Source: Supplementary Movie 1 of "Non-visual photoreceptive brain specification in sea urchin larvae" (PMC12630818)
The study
The authors use single-cell RNA sequencing, in situ hybridization, gene knockdown and behaviour tests to study serotonergic neurons and light-sensing opsins in the anterior neuroectoderm of larvae.

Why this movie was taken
It follows living cells marked by z167, a gene used as a marker for dorsal serotonergic neurons and their precursors. Eggs were injected with a DNA construct in which about 4 kb of putative z167 regulatory sequence, with an Endo16 basal promoter, drives the fluorescent protein Venus. The embryo was imaged live at the prism stage, in a single panel. Green spots are taken to be Venus-expressing cells; the supplement's legend calls z167 expression magenta, but magenta appears in the frames as an arrowhead and label ('Z167-cell'). What the orange channel shows is not stated. A white dashed line in the annotated last frame, labelled 'anterior border', marks the boundary of the anterior serotonergic neurons. The printed clock runs from 0:00 to about 2 h 20 min. Scale bar 10 µm.

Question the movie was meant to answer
How do the z167-reporter cells behave over time, and where do they lie relative to the anterior border?

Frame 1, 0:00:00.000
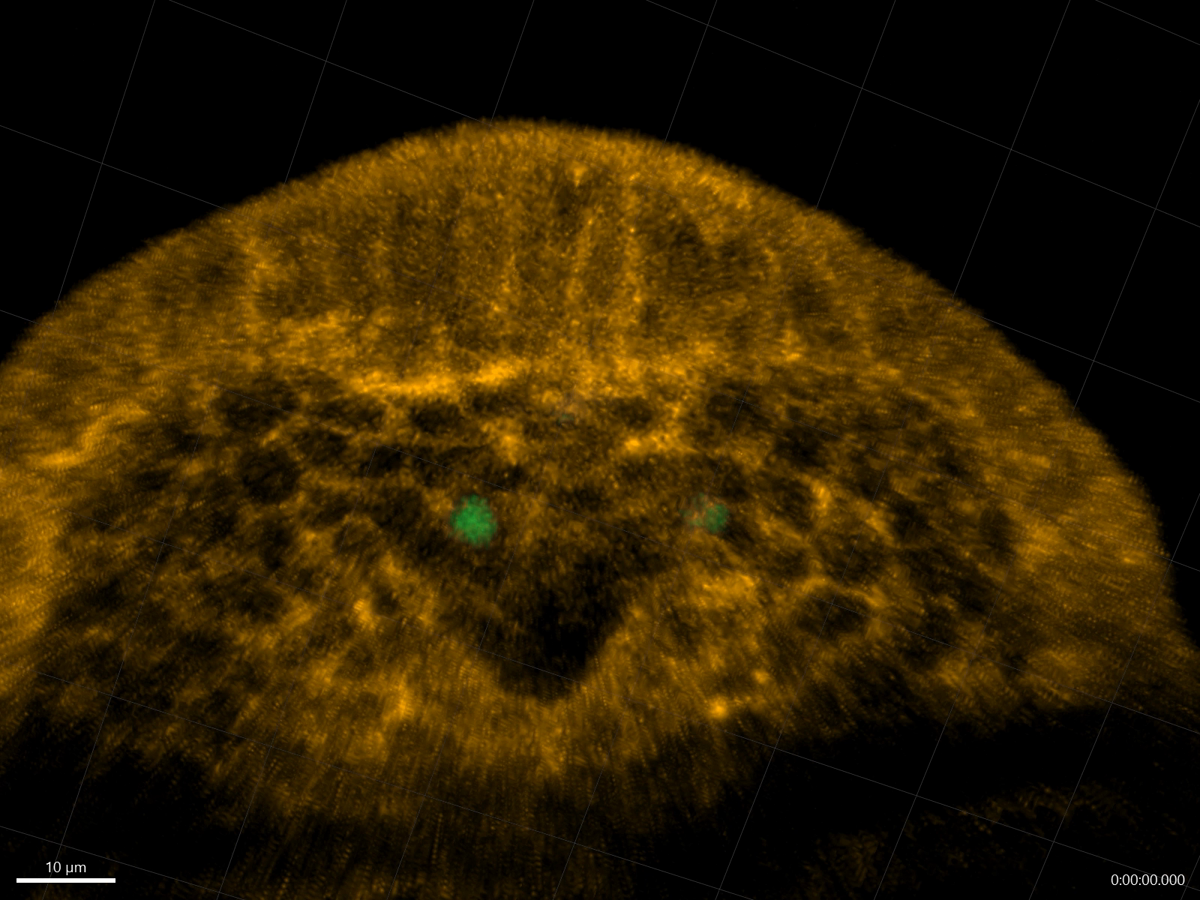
The anterior neuroectoderm is the patch of epithelium at the front of the sea urchin embryo that produces the larva's serotonergic neurons. In other sea urchin work, FoxQ2 and low Wnt signalling set up this territory, Delta-Notch signalling limits how many cells become neurons, and the mature serotonergic neurons help control swimming. Here the z167 regulatory DNA drives Venus in presumed dorsal serotonergic neurons or their precursors, so the movie can test whether these cells stay put, divide, move or extend processes, and where they sit relative to the anterior neurons.

At the prism stage, the tissue is a continuous dome of cells. The counterstain, whose identity is not stated, picks out tall streaks under the anterior surface, probably the sides of columnar cells, and a cobbled field of cell outlines behind them. Two separate cells in that field have the reporter on, one stronger than the other, about 24 µm apart on either side of a dark hollow that may be part of the blastocoel. Each signal is compact, roughly 4–5 µm across, with no visible axon. Injected DNA is inherited mosaically, so unlabelled neighbours could still express z167, and the brightness difference may reflect construct copy number or depth.

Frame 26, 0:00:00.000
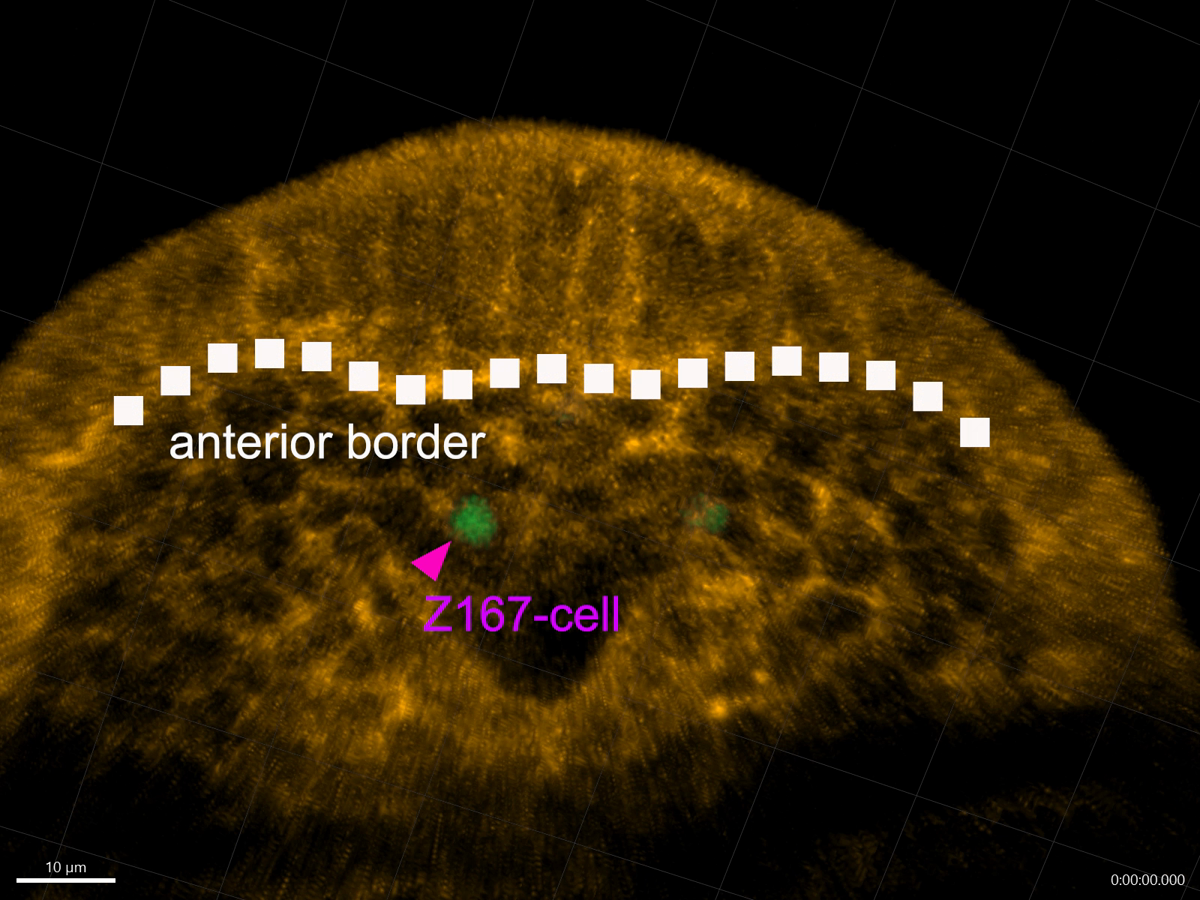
No developmental time has passed: the clock still reads zero and both Venus cells and their neighbours are unchanged, so this is the starting arrangement with landmarks added. The z167-reporter cell the authors point out begins clear of the boundary of the anterior serotonergic neurons. It sits about 14 µm from the border in this view, roughly three widths of its Venus signal, with unlabelled cells in between. The weaker, unmarked Venus cell lies at a similar distance on the other side of the hollow. The border runs along the bright counterstained band where the tall columnar streaks give way to the cobbled cells.

Both reporter cells have therefore turned on z167 regulatory DNA while apart from the border, which fits precursors specified outside it but does not show their fate. If they later join the anterior neurons, this gap should shrink; if they form a separate dorsal group, it should persist. Depth could hide part of the true separation.

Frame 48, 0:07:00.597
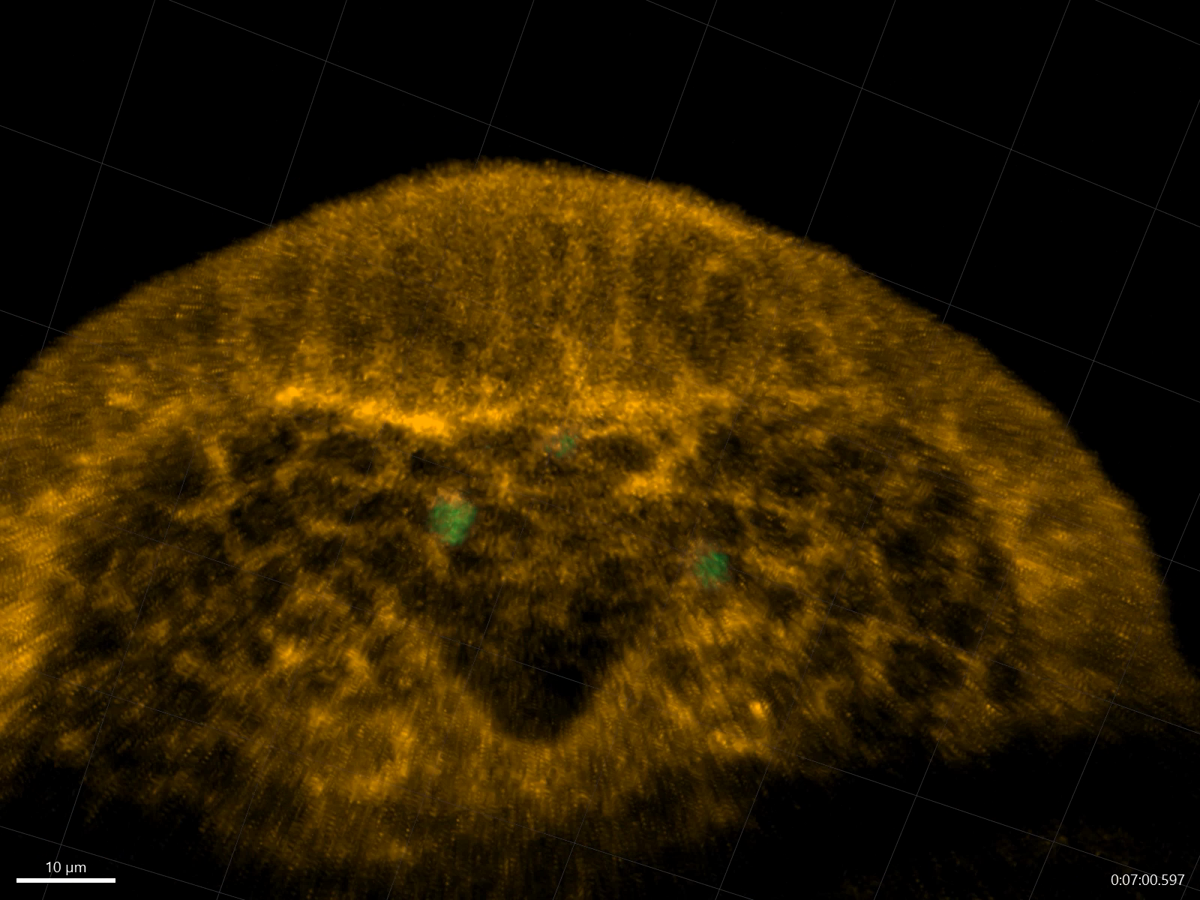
The marked z167-reporter cell steps toward the anterior neurons, while its weaker partner mostly stays with the tissue around it. The whole embryo shifts about 4 µm posteriorly, carrying the dome, border band, hollow and neighbouring cells together, but the marked cell does not follow. Its gap to the border shrinks from about 14 to 10 µm, and it moves away from the hollow by a similar amount. Nearly all of this happens in the first 3.5 minutes, at just over 1 µm per minute; it then moves back with the tissue, slipping only about 1 µm sideways. That is a plausible crawling speed, and the cell body probably moves between or beneath its neighbours. It stays compact, with no visible leading process. Cells right beside it keep pace with the border and hollow, so a tilt of the embryo is an unlikely cause, although depth is not measured. Its Venus dims by about half after the step, which may mean it lies deeper.

A third, faint Venus spot lies just behind the border. It was barely detectable at time zero, so the earlier count of two signals was incomplete. Its slight brightening could reflect depth rather than more Venus.

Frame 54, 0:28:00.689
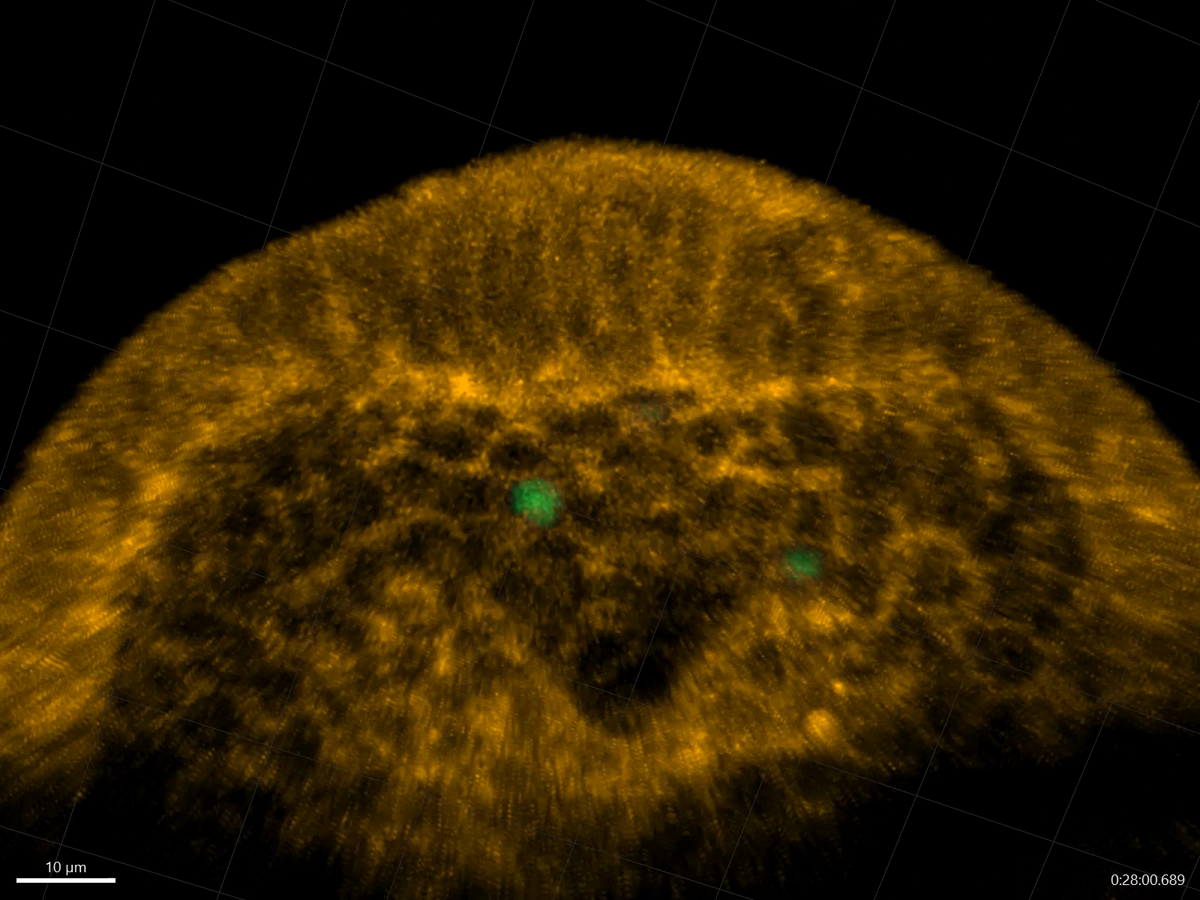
The marked z167-reporter cell has stopped gaining on the anterior neurons and now travels with the surrounding tissue. Over 21 minutes the dome, border, hollow and all three Venus cells shift sideways together by about 8–9 µm, so the embryo itself drifted or turned. The marked cell's gap to the border stays near 10 µm to within about 1 µm, so the ground it gained is neither extended nor lost. It slips only 1–3 µm sideways against its neighbours. Its distance from the weaker cell varies between about 23 and 28 µm without a lasting trend. The earlier approach therefore looks like one brief step followed by a rest, rather than a steady crawl.

The marked cell's Venus signal becomes brighter and rounder, but this only restores its brightness at time zero. A cell moving back toward the viewer explains that better than new reporter production. The weaker cell's signal merely fluctuates. Neither cell divides or visibly extends a process. The third spot flickers near the detection limit beside the border, so it gives no evidence of changing expression.

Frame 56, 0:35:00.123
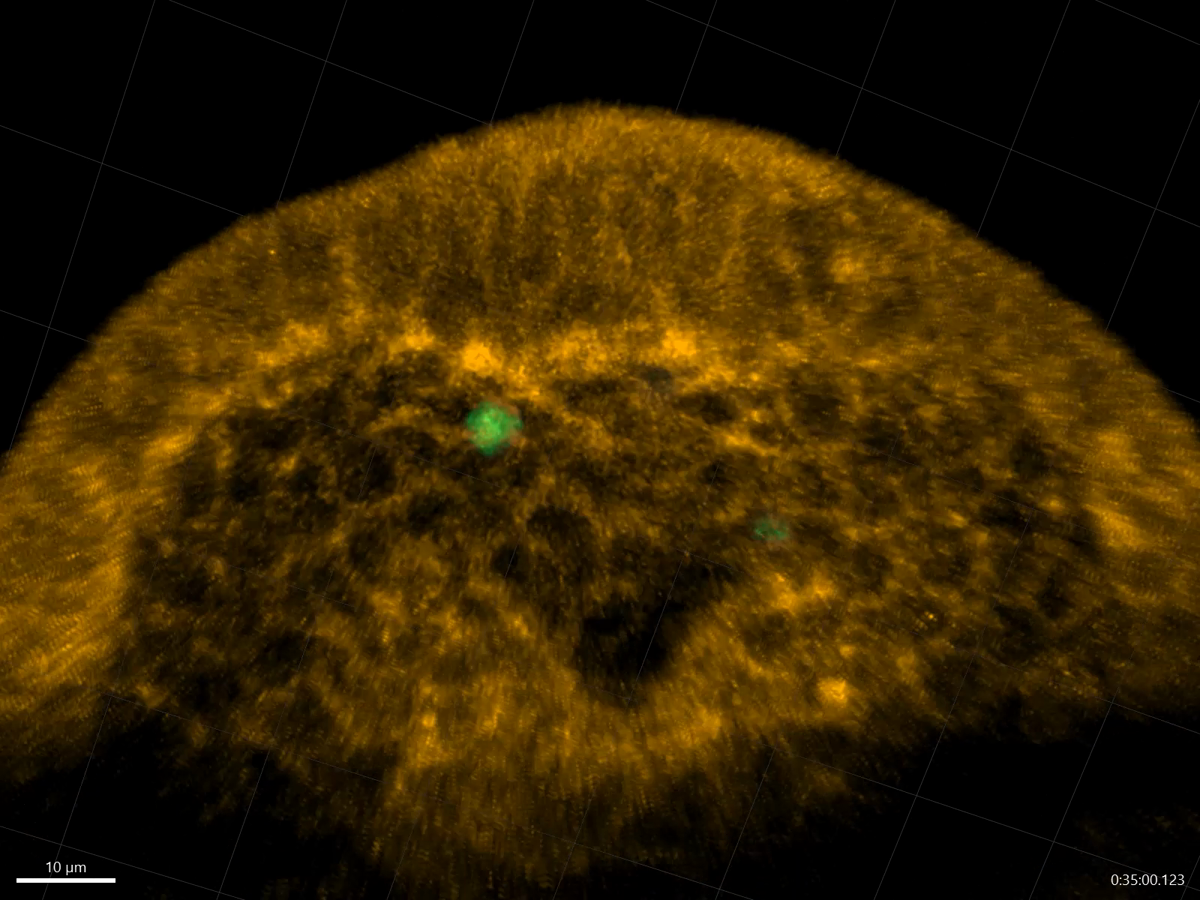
The marked z167-reporter cell resumes its move toward the anterior neurons, so its earlier halt now looks like a pause. Its gap to the border closes from about 11 to 6 µm, nearly all in the first 3.5 minutes at over 1 µm per minute, and then holds. It also moves several micrometres farther from the hollow, while the weaker Venus cell keeps its distance from the border. The cells around it move with the border and hollow, so neither embryo drift nor tilt readily explains the approach.

The marked cell also slips about 5 µm sideways against its neighbours, and the weaker one slips 3–4 µm the same way. The surrounding tissue does not share this slip, so it is not the embryo turning; the two cells may simply be moving alike, or the embryo may have shifted between recording one signal and the other. Stop-and-go advance would suit a cell body that repeatedly grips and releases its neighbours, but the cell stays rounded, with no visible process or division. Its Venus signal strengthens slightly as the weaker cell's fades; reporter accumulation and changing depth remain alternatives.

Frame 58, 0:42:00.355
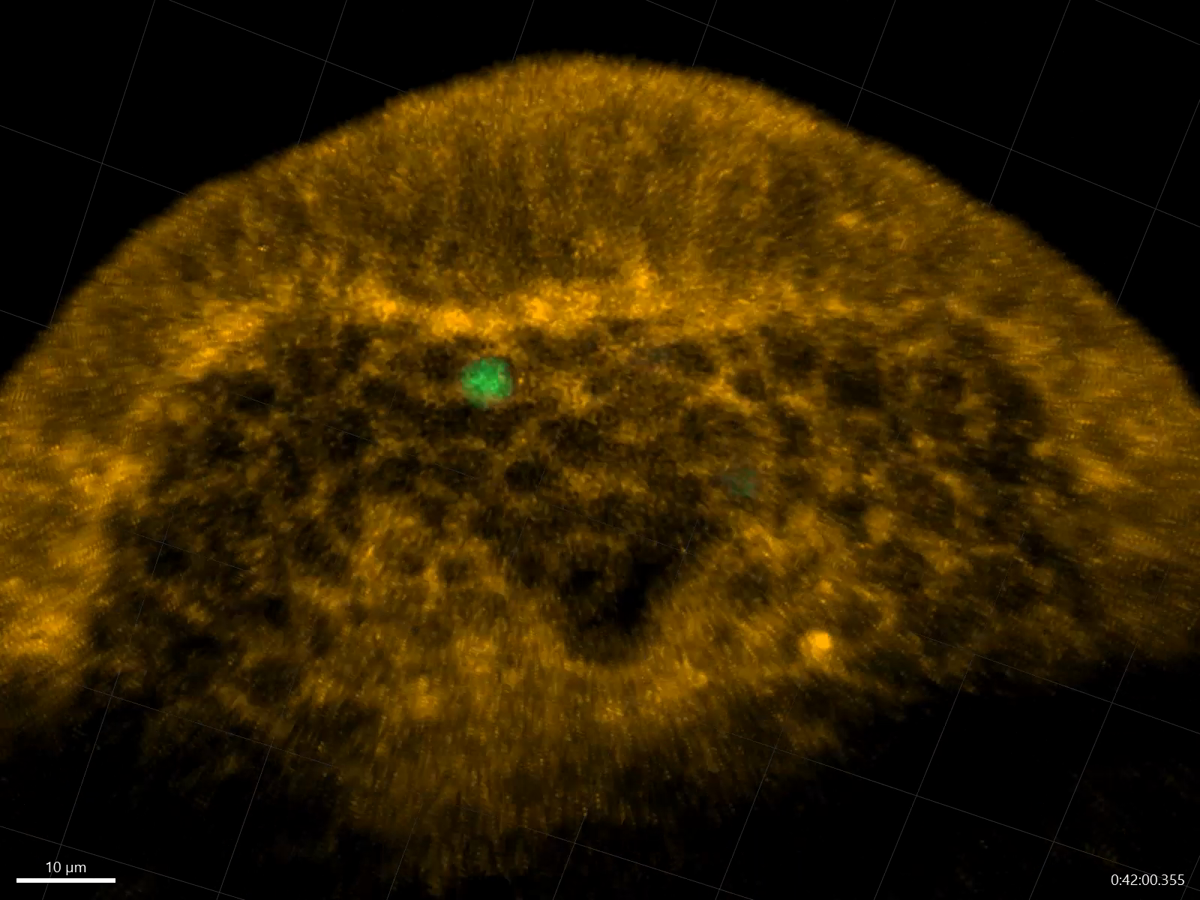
The marked z167-reporter cell keeps the ground it gained and ends just behind the anterior neurons, but it does not sit still there. The dome, border, hollow and weaker Venus cell all shift about 4–5 µm anteriorly, and most of the marked cell's displacement is this whole-embryo drift. Relative to its neighbours it first drops back about 2 µm and slips outward, then in the next 3.5 minutes moves about 4 µm forward and toward the midline. Its gap to the border therefore widens from about 6 to 7–8 µm and returns to 6 µm, with no net gain. This suits a motile cell shuffling beside the border rather than one firmly held by adhesion. The cell lengthens toward the border while it is farthest back and then rounds up again, too briefly to call a process; movement during the scan could also stretch it.

The weaker cell keeps its distance from the border while its signal fades further. Venus is a stable protein that should not be lost within minutes, so this cell is probably sinking deeper or turning out of view rather than switching z167 off.

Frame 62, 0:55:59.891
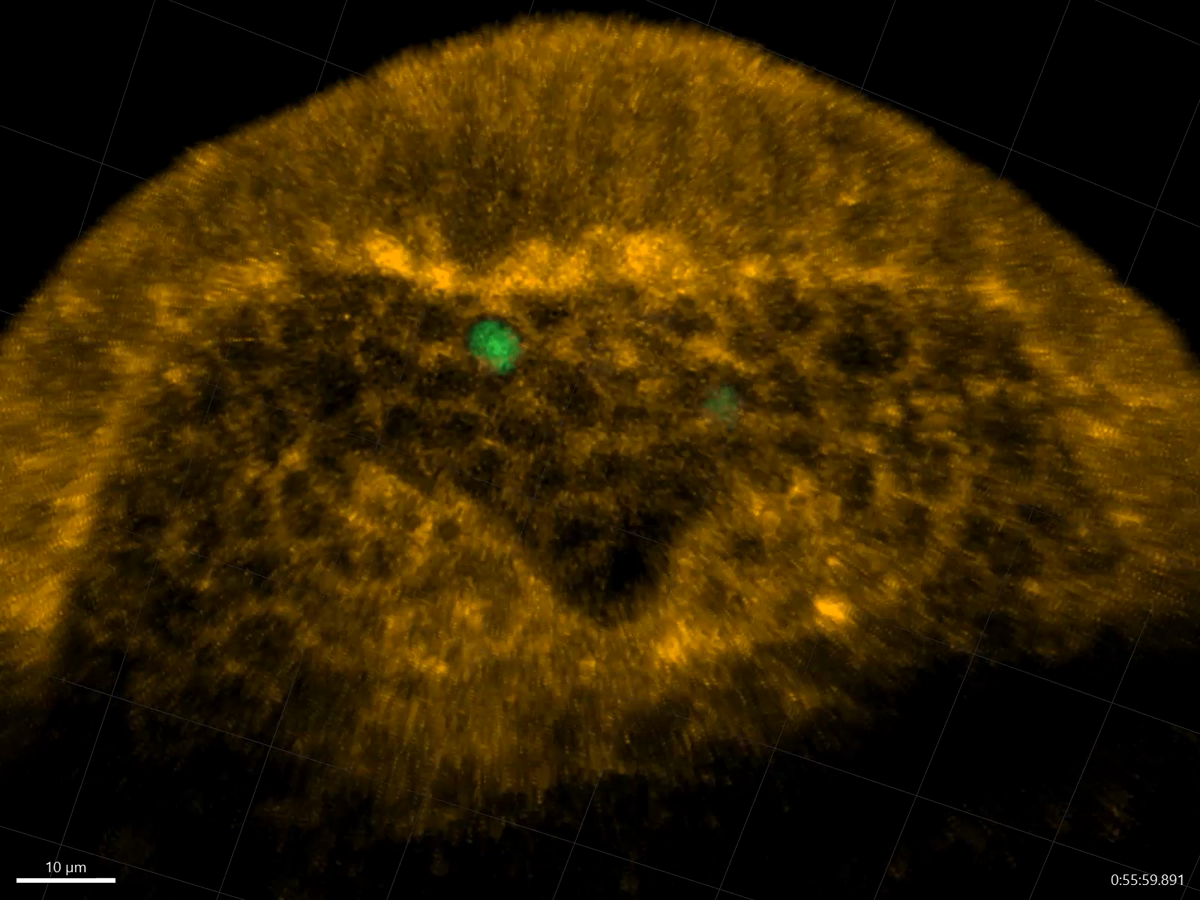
The weaker z167-reporter cell now approaches the anterior neurons, while the marked cell stays within reach just behind them. The dome, border and hollow again drift about 4 µm anteriorly, but the weaker cell goes about 8–9 µm. Its gap to the border hardly changes for seven minutes, then falls from roughly 17 to 12–14 µm in the last seven, at about 0.6 µm per minute. The tissue around it does not share this, so it advances through its neighbours or moves over them at another depth.

The marked cell's gap only fluctuates around 5–6 µm, yet it is not fixed in place. It slides about 5 µm toward the midline in the first seven minutes and then largely returns. It seems to patrol behind the border without advancing. Two cells moving at different times and in different directions fit independent migration of z167 cells. The weaker cell's Venus partly recovers, supporting a depth change behind its earlier fading. Neither cell divides or shows a process.

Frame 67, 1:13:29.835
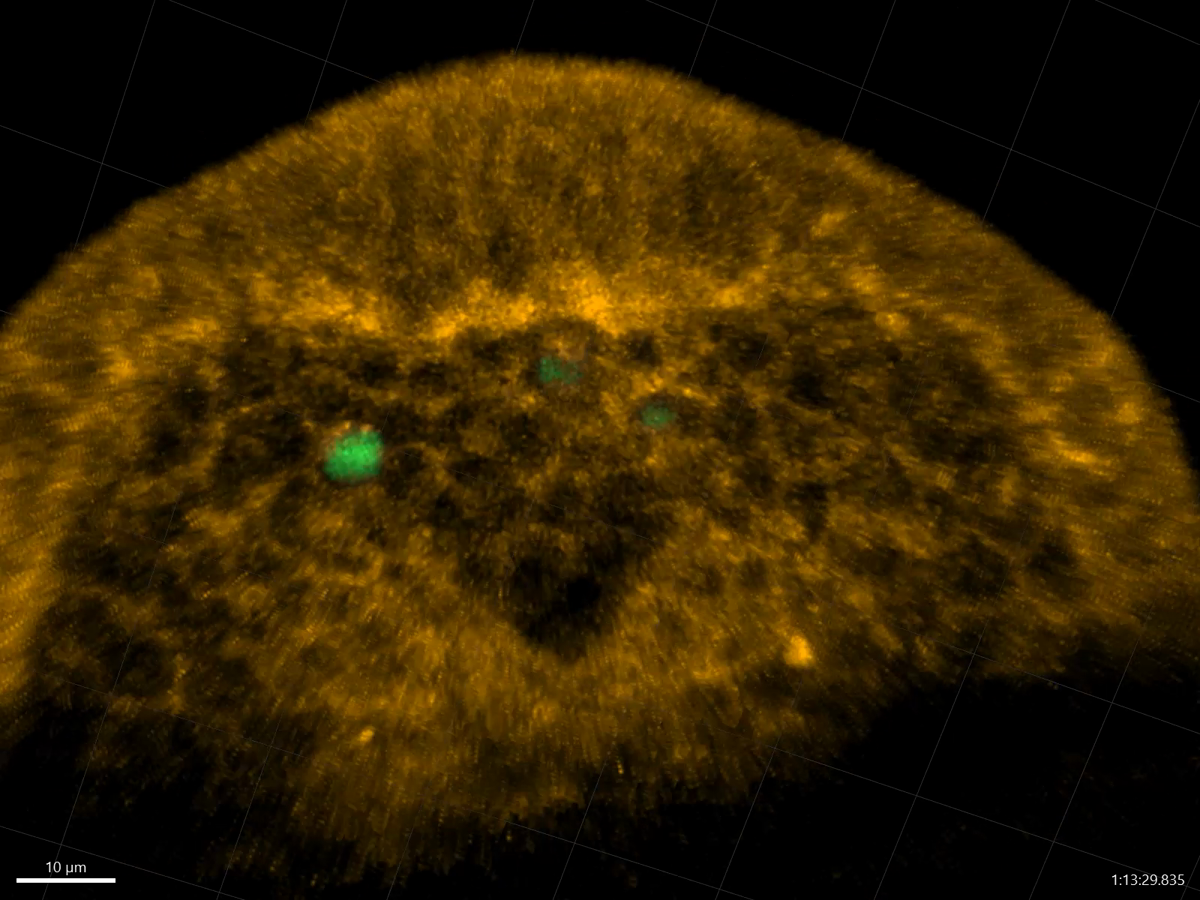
The marked z167-reporter cell leaves its place just behind the anterior neurons and withdraws, so it had not settled there. It stays about 5–6 µm from the border for some ten minutes, then retreats to about 13–14 µm in the last seven, while also sliding sideways away from the hollow. After subtracting embryo drift it covers roughly 10 µm, about 1.5 µm per minute, so any adhesion there was temporary. The weaker cell first slips back to about 18 µm, then advances to 10–11 µm.

The border, hollow and cells beside the marked cell all keep moving together, so neither drift nor a simple tilt explains opposite movements on one tissue. They favour independent motility, probably with repeated loosening and renewal of contacts, although movement in depth is not measured. A faint third Venus spot reappears near the border before the marked cell withdraws; that cell stays whole, so nothing supports division. The marked cell brightens and flattens slightly but shows no clear process.

